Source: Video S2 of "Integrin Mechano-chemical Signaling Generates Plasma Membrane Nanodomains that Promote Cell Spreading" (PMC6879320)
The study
The authors use fluorescence microscopy of cultured cells to ask how integrin signalling relates to the nanoscale organisation of GPI-anchored proteins (lipid-anchored proteins of the outer membrane leaflet), and whether that organisation matters for integrin-dependent cell behaviour.

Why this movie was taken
It compares living Chinese hamster ovary (CHO) cells freshly plated on fibronectin-coated glass, an integrin ligand. Three panels, labelled in the frames: left, wild type (WT); middle, mutant lacking PGAP2 and PGAP3, enzymes that remodel the GPI anchor's unsaturated acyl chains to long saturated ones; right, the mutant with both enzymes restored (Rescue). Greyscale fluorescence shows the cell at the glass; the label is not stated for this movie (probably GFP-GPI imaged by TIRF, as in the paper's other spreading recordings), so brightness should not be over-interpreted. 60 frames, 15 s apart; clock (min:s) runs from 00:00 to 14:45. Scale bars 10 µm.

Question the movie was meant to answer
Does loss of GPI-anchor remodelling affect how cells behave after contacting fibronectin, in contact area, edge shape and timing, and does restoring the enzymes make a difference?

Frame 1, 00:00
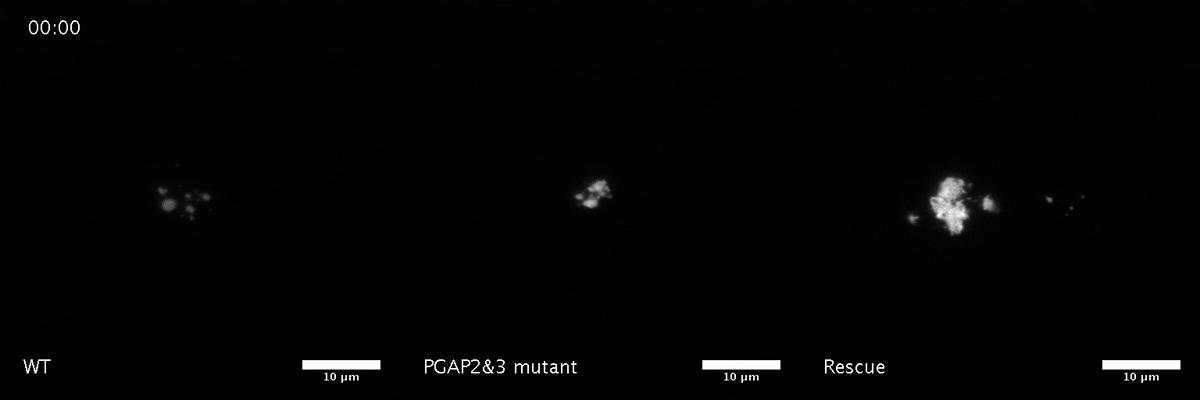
Each CHO cell is settling from suspension onto fibronectin, and all three are still at first contact, touching the glass through only a few membrane patches. Normally, integrins that bind fibronectin recruit talin and vinculin and signal through Src-family kinases, FAK and Rho-family GTPases. Actin polymerisation then pushes the edge outward while new adhesions hold it down, turning a round cell into a flat one. In other work, GPI-anchored proteins form actomyosin-driven nanoclusters, with long saturated acyl chains coupling across the bilayer to inner-leaflet phosphatidylserine and cortical actin. Without PGAP2 and PGAP3 the anchors keep unsaturated chains, which should weaken that coupling; the experiment asks whether spreading then suffers.

The wild-type cell touches at scattered spots, the largest about 2 µm across, and the mutant at a tight cluster under 5 µm wide. The rescued cell already has an irregular patch about 7 µm long with satellite contacts, probably where surface folds or blebs reach the glass. If this is TIRF, most of each cell lies above the illuminated layer and is invisible. The rescued cell's lead may simply reflect earlier landing, so no genotype effect can be read yet; none has a continuous spreading edge.

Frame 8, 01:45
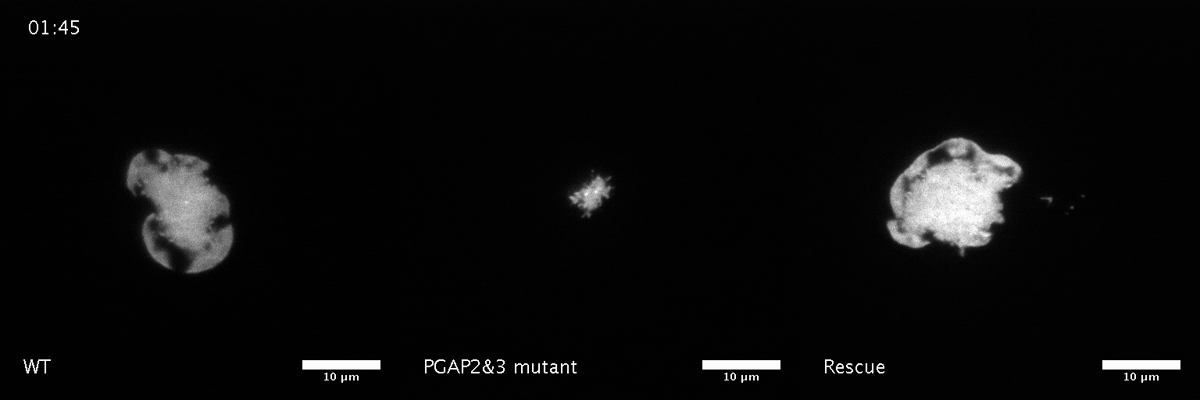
The wild-type and rescued cells have switched from tentative contact to active spreading, while the mutant has not. In wild type, the scattered contacts consolidate by about 00:30, and a fan emerges by 01:00. Rounded lobes then grow until the footprint spans roughly 14 × 16 µm. The rescued cell fills in its core first, then sends out separate crescents that largely merge into a continuous arc by 01:45. Its leading edge gains 1.2–1.4 µm in the last 15 s, a pace suited to lamellipodia, probably built by Rac- and Arp2/3-driven actin assembly downstream of integrins. Dark pockets behind the rims suggest that the protruding edge touches down ahead of membrane still arched off the glass.

The mutant's contact creeps from about 9 to 15 µm², a jagged patch about 6 µm across, without a fan. Wild type started with no larger a footprint and now covers about nine times the mutant's area, so initial contact area alone doesn't explain the lag. The pattern fits a need for remodelled GPI anchors, but with one cell per genotype, differences in landing time or cell health remain possible.

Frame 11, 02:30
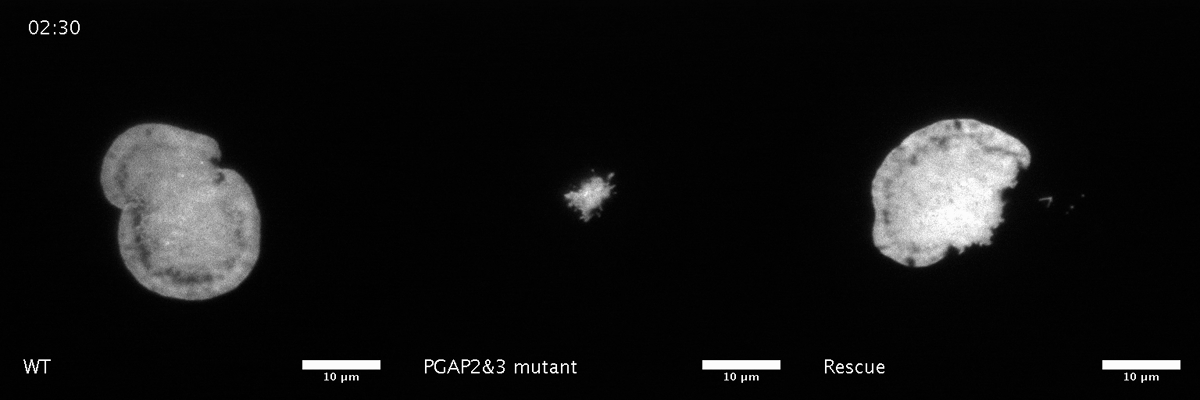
The wild-type cell is now in fast, continuous spreading. Its edge advances about 1.1 µm every 15 s in several directions without slowing, and in 45 s the footprint grows about 2.5-fold in area, to roughly 21 × 23 µm. Such steady speed suggests that actin assembly pushes the edge while membrane tension isn't yet limiting it, probably because surface folds supply membrane. Spreading fibroblasts pass through a comparable phase of continuous protrusion with very little traction (PMC2581916). The two lobes close in on the clefts between them, suggesting that separate protrusion zones are joining into one front. The gaps behind the rim narrow to a broken band as the membrane there settles onto fibronectin, supporting the idea that the edge lands first.

The rescued cell has similarly sealed most gaps behind its arc, but advances more slowly (about 0.5–1 µm per 15 s) and mainly on one side. Its opposite margin stays ragged and barely moves, so lamellipodial activation there seems local.

The mutant's patch creeps outward to about 6.5 µm, gaining only some 4–5 µm² while wild type gains over 200. It appears stalled between attachment and sustained protrusion, though a late start remains possible.

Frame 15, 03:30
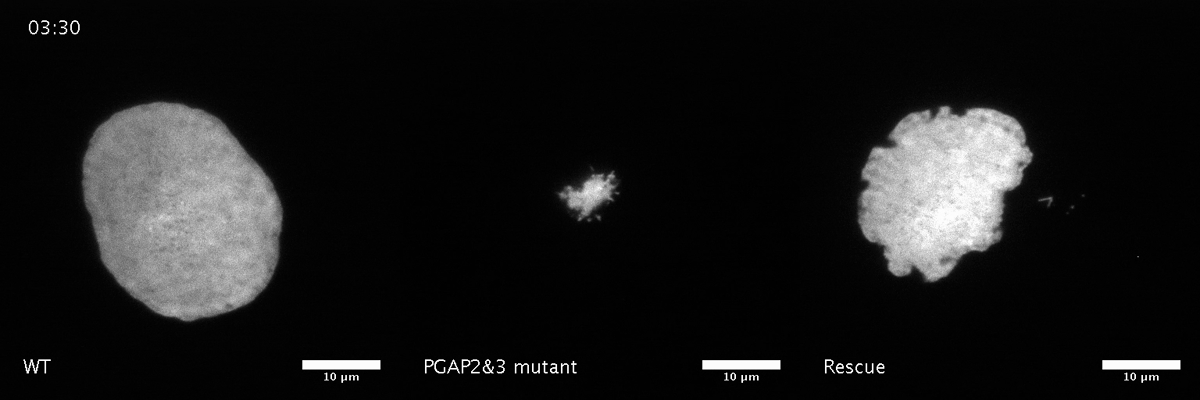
Wild-type spreading is now slowing as its separate protrusions become one continuous front. The clefts are nearly gone, leaving a near-oval footprint of about 26 × 29 µm, while the gaps behind the rim disappear, so the membrane now lies on fibronectin almost everywhere. Edge advance drops from about 1 µm to 0.3–0.5 µm per 15 s, and the margin turns slightly uneven. In other spreading cells, a similar slowdown is linked to using up membrane folds and blebs (PMC3728925); that may be starting here.

The rescued cell also seals its rim gaps, but its smooth arc breaks into scallops from about 02:45–03:00. Some sectors gain 1–2 µm while notches between them stall or pull back, perhaps because protrusion has become patchy or contraction competes with it. Its ragged side advances unevenly, from almost nothing to about 1 µm, so rescue restores spreading here without fully matching wild type.

The mutant elongates to about 8 µm, its area rising by only about a fifth. It can probe the glass with short projections and fill slowly between them, but still forms no sustained lamellipodium.

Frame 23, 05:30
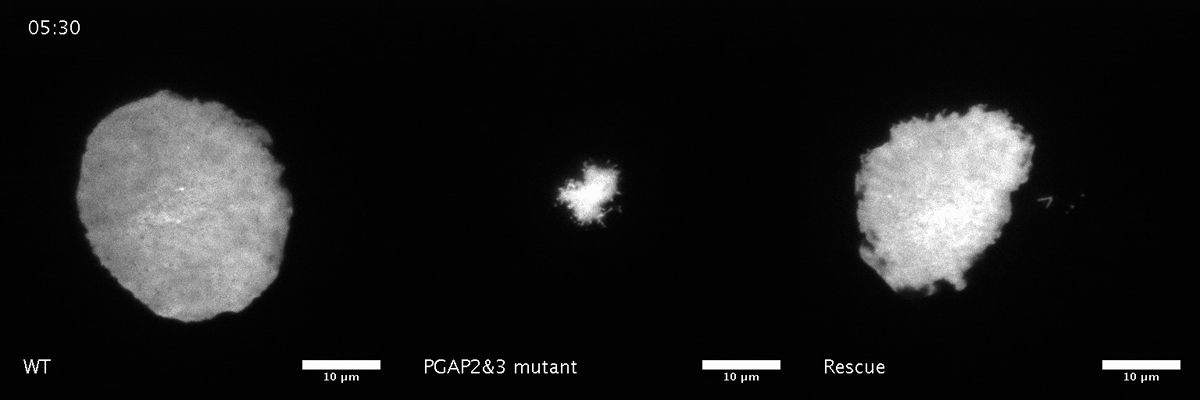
The wild-type cell has largely left fast spreading and now extends slowly and patchily. It gains only about 2 µm in each dimension over two minutes, averaging roughly 0.1 µm per 15 s per edge. Its flatter flank fills out, then from about 04:30 that margin turns finely serrated while other sectors stay smoother. In other work, fibroblasts on fibronectin enter a slower phase as membrane reserves run low, with myosin contraction pulling against protrusion and adhesions. A similar shift is likely here, though neither tension nor myosin is visible.

The rescued cell's broad scallops give way to fine teeth as notches partly fill. Its net gain is small, mostly 1–2 µm at one end, where thin flaps with gaps behind them suggest brief, local protrusion or ruffling.

The mutant now fills some space between its projections, becoming a more compact patch about 8 µm across. It is therefore not completely arrested, but this slow consolidation still lacks a broad advancing front, even as the other two cells approach a plateau.

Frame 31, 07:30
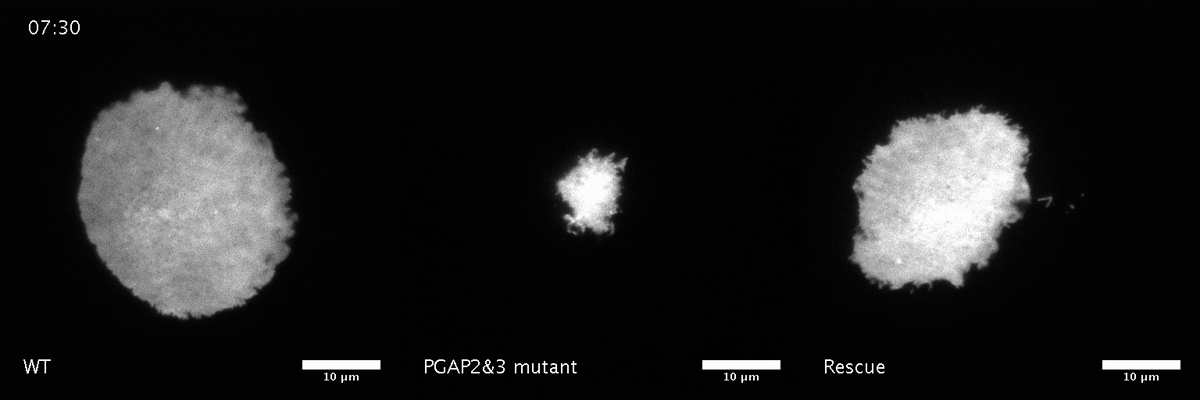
The wild-type cell has reached a plateau, its edge now cycling locally instead of advancing. Its footprint holds at about 28 × 30 µm, with a small bulge and then short lobes gaining roughly 1 µm at one end while the opposite margin slips back slightly. Fine teeth now run along much of the edge, with one flank still smooth. Probably actin-driven protrusion and contraction nearly balance, with adhesions holding some points while the membrane between them retracts.

The rescued cell also redistributes its edge with little net gain. One corner swells, narrows to a ragged tip by 06:45, then partly fills in, while a straight flank bows outward, making the outline fuller.

The mutant is now the only cell clearly growing, from about 8 to 9 × 11 µm, as a deep notch fills. Its area rises by roughly 60%, about 12 µm² per minute, against nearly 300 for wild type at its fastest. From about 06:45 its margin carries small curled loops, possibly tiny ruffles or the feet of blebs; in the paper's phase-contrast recording (Video S3), mutant cells are rimmed with round, bleb-like bulges. Its edge can therefore advance, but locally, and a severe delay fits better than a complete block.

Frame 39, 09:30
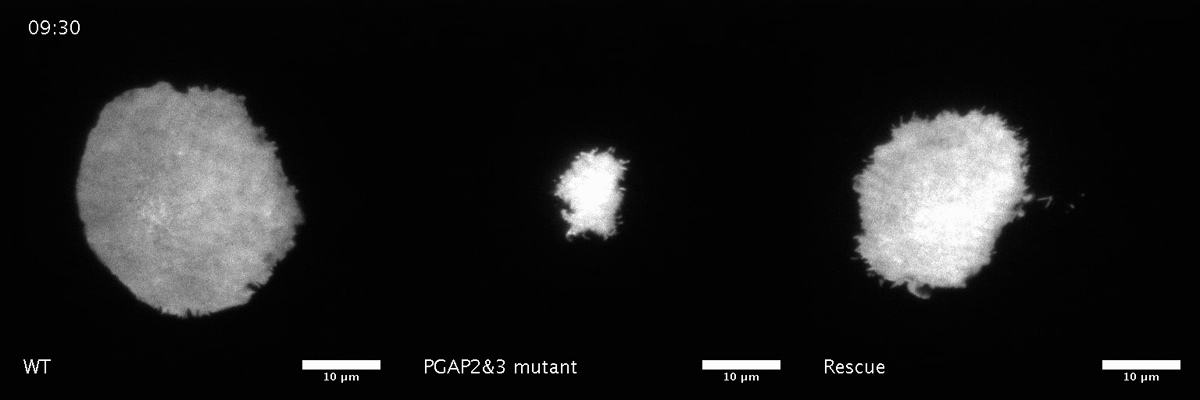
The wild-type and rescued cells are remodelling their edges at nearly constant area. In wild type, one flank protrudes about 1 µm from roughly 08:15 and sharpens into a blunt corner, and some of the fine teeth around it merge into straighter, smoother edge by 09:15. Smoothing means protrusion has filled in between held points, probably a local, short-lived lamellipodial burst under limiting tension rather than renewed spreading.

The rescued cell fills the notches along one flank, becoming rounder, but thin spikes about 1 µm long persist around much of its margin. A broad flap beside it withdraws by about 08:30, leaving spikes and a small loop, so some spikes are probably retraction fibres at adhesions; others could be filopodia. A curled flap appears at the opposite end by 09:15, consistent with a brief ruffle.

The mutant keeps growing, though at about half its previous pace: its area rises by roughly a fifth, to about 9 × 11–12 µm. Its marginal loops are largely absorbed by 08:15 as the membrane around them fills in, so small local protrusions do become lasting contact. The gain is still too slow to bring it near the other two cells.

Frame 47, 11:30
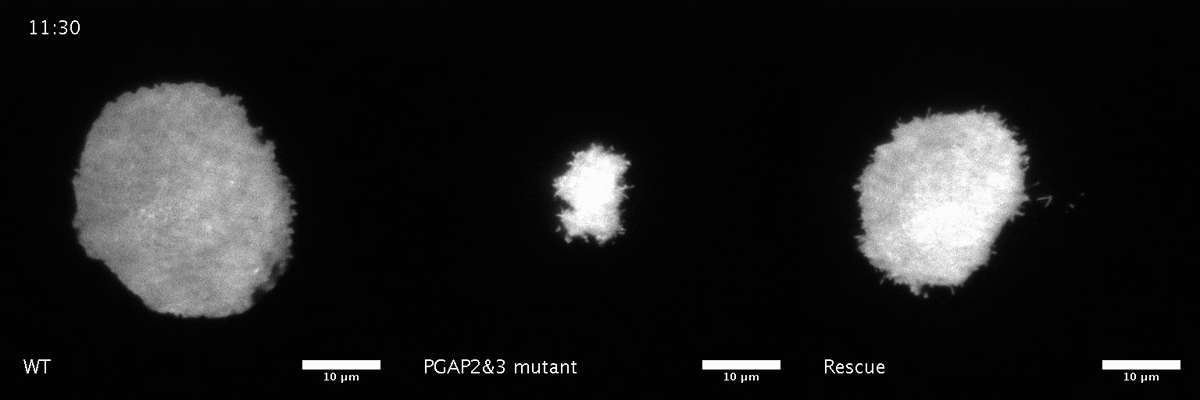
The wild-type cell keeps its plateau by swapping which stretch of edge is protruding. Its blunt corner slips back nearly 1 µm by 10:15, so that burst was short-lived. The teeth at one end meanwhile merge into smooth edge, and the long-smooth flank becomes serrated from about 10:30, with a small shoulder pushing out by 11:15. At 11:30 a thin flap with dark gaps behind it marks a new local protrusion, its edge touching down ahead of the membrane behind. Local switching of actin assembly against tension and contraction could explain this turnover.

The rescued cell's curled flap shrinks to a short spike, as expected for a ruffle, and its area slips by about 3%. The small loop left at its edge merges into the margin by 10:00, and a thin, filopodium-like spike reaches about 2 µm outward by 11:15. A V-shaped fleck just beyond stays fixed; it was there in the first two minutes, long before the nearby flap, so it is probably separate membrane or debris.

The mutant gains about another sixth in area and lengthens by about 1 µm, to roughly 10 × 13 µm, even as a side notch deepens and leaves a waisted, spiky patch. Local extension thus outpaces withdrawal, still without a broad front.

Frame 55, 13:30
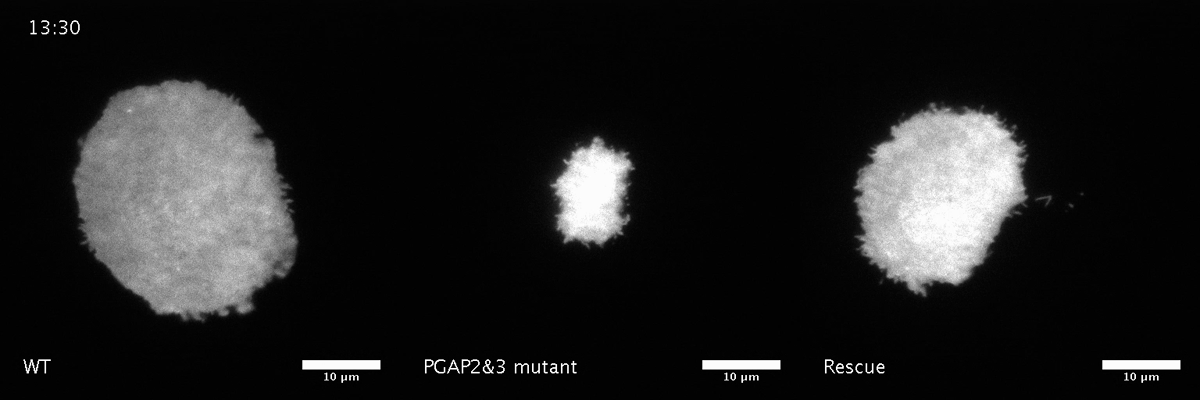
The wild-type cell stays at its plateau, about 28 × 31 µm, while local protrusions succeed or fail around it. The flap seen at 11:30 loses most of the dark gaps behind it by 12:15, so part of that membrane settled onto fibronectin, adding little area; a small pocket reopens there around 13:00, so the contact is not fully secure. A second small flap pushes out at one end from about 12:15. By 13:30 it has broken into stubby teeth, probably because the membrane between its attached points withdrew. The shoulder on the once-smooth flank also recedes into a finely toothed edge, as expected if contraction and tension pull back edge between adhesions.

The rescued cell keeps its area and rounds slightly as one shallow corner fills, with small curled folds, probably ruffles, appearing there between about 12:30 and 13:15. It remains spiky.

The mutant fills its deep side notch between 11:45 and 12:45, erasing the waist. Its patch reaches about 10 × 14 µm, some 15% larger than two minutes earlier, so the notch was a reversible local fluctuation on a slow but steady expansion that still lacks a broad lamellipodial front.

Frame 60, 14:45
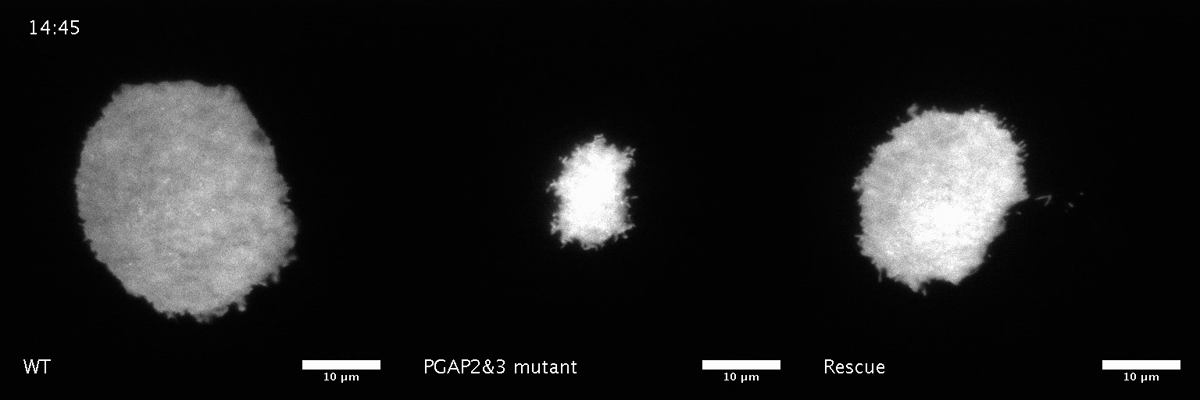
The wild-type cell ends at its plateau, about 28 × 31 µm, still turning over its edge locally. Along one flank, the teeth and a notch fill into smooth edge by about 14:15, leaving a dark pocket just behind it, so the new edge again touched down ahead of membrane still off the glass. A thin lobe farther along breaks into spikes that shorten by 14:45, a protrusion that probably failed to hold against tension and contraction.

The rescued cell holds about 22 × 24 µm, changing only small marginal features. The mutant grows more short projections and is still enlarging, by about a tenth in 75 s; at about 11 × 15 µm including projections, it remains smaller than wild type was at 01:45.

By rough estimate, the mutant covers a sixth of the wild-type area and the rescued cell over half. This supports a role for GPI-anchor remodelling in turning fibronectin contact into fast, sustained lamellipodial spreading, with substantial but incomplete rescue. The mutant has not reached a plateau, so its final area is unknown. One cell per genotype cannot establish the effect, and this movie shows neither nanoclusters nor integrin signalling.

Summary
CHO cells meeting fibronectin normally use integrin adhesion to switch on actin-driven protrusion. Remodelled GPI anchors probably support that signalling by coupling nanoclusters to cortical actin, though this movie shows only the footprint.

At 00:00 all three cells touch through small patches. By 01:45 the wild-type and rescued cells push out lamellipodia-like fronts. Around 02:30 wild type advances about 1.1 µm per 15 s, and dark gaps behind the rim suggest the edge lands before the membrane behind it. From about 03:30 its front becomes continuous and slows, plausibly as membrane tension and contraction grow. By 07:30 it is at a plateau of about 28 × 30 µm, where local protrusion and retraction nearly balance. The rescued cell spreads mainly from one side, then settles near 22 × 24 µm with a spiky margin.

The mutant is only about 6.5 µm across at 02:30, then creeps outward by filling in between short projections. It grows fastest from 05:30 to 07:30, at about 12 µm² per minute against a wild-type peak near 300, and never pauses for long. By 14:45 it reaches about 11 × 15 µm, still enlarging, without ever forming a broad front.

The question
Partly. The mutant cell attaches but spreads late, slowly and with a jagged edge. Wild type and rescue have broad fronts at 02:30, when the mutant has only a small spiky patch. At 07:30 and 14:45 the gap persists; the mutant ends at roughly a sixth of wild-type area. Restoring both enzymes brings back early, fast spreading and over half the wild-type area. This fits a requirement for anchor remodelling in fast spreading. A second wild-type cell (Video S1) also spreads rapidly and nears its plateau by about 06:00. In hour-long phase-contrast recordings (Video S3), mutant cells do flatten, but later than wild type and with bulging, bleb-like margins, so the defect looks like delay and a changed mode of spreading rather than a block. With one cell per genotype here, cell size, health and landing time are uncontrolled, the rescued cell's initial contact was already larger, and nothing tests nanoclusters or integrin signalling directly.

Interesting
1. The edge lands ahead of arched membrane in wild type and rescue (02:30), as a band behind a broad rim. The mutant shows only small curled loops (06:45–07:45), which could be ruffles or blebs. It may linger in an early blebbing phase, which precedes continuous protrusion in spreading fibroblasts (PMC2581916). Confidence: moderate for the pattern, low for the cause. Test with interference reflection plus actin and Arp2/3 imaging, and by activating Rac optogenetically in mutants.

2. The rescued cell spreads from one side, while its ragged side faces fixed specks visible from 00:00, one of which lengthens into a V by 01:15. Early-deposited membrane, debris or uneven fibronectin could be involved. Confidence: low. Test with labelled fibronectin, membrane dye and recordings from before landing.

3. The rescued cell's margin turns spiky earlier than wild type's (about 0.9 against 0.3 thin spikes per 10 µm of edge at 07:30), but wild type roughly catches up by 14:45; the mutant stays spikiest, near 2. Re-expression may only partly restore remodelling, or the cells may simply stop spreading at different times. Confidence: low. Test by scoring many cells against enzyme level and GPI-anchor lipid composition, imaging actin to separate filopodia from retraction fibres.

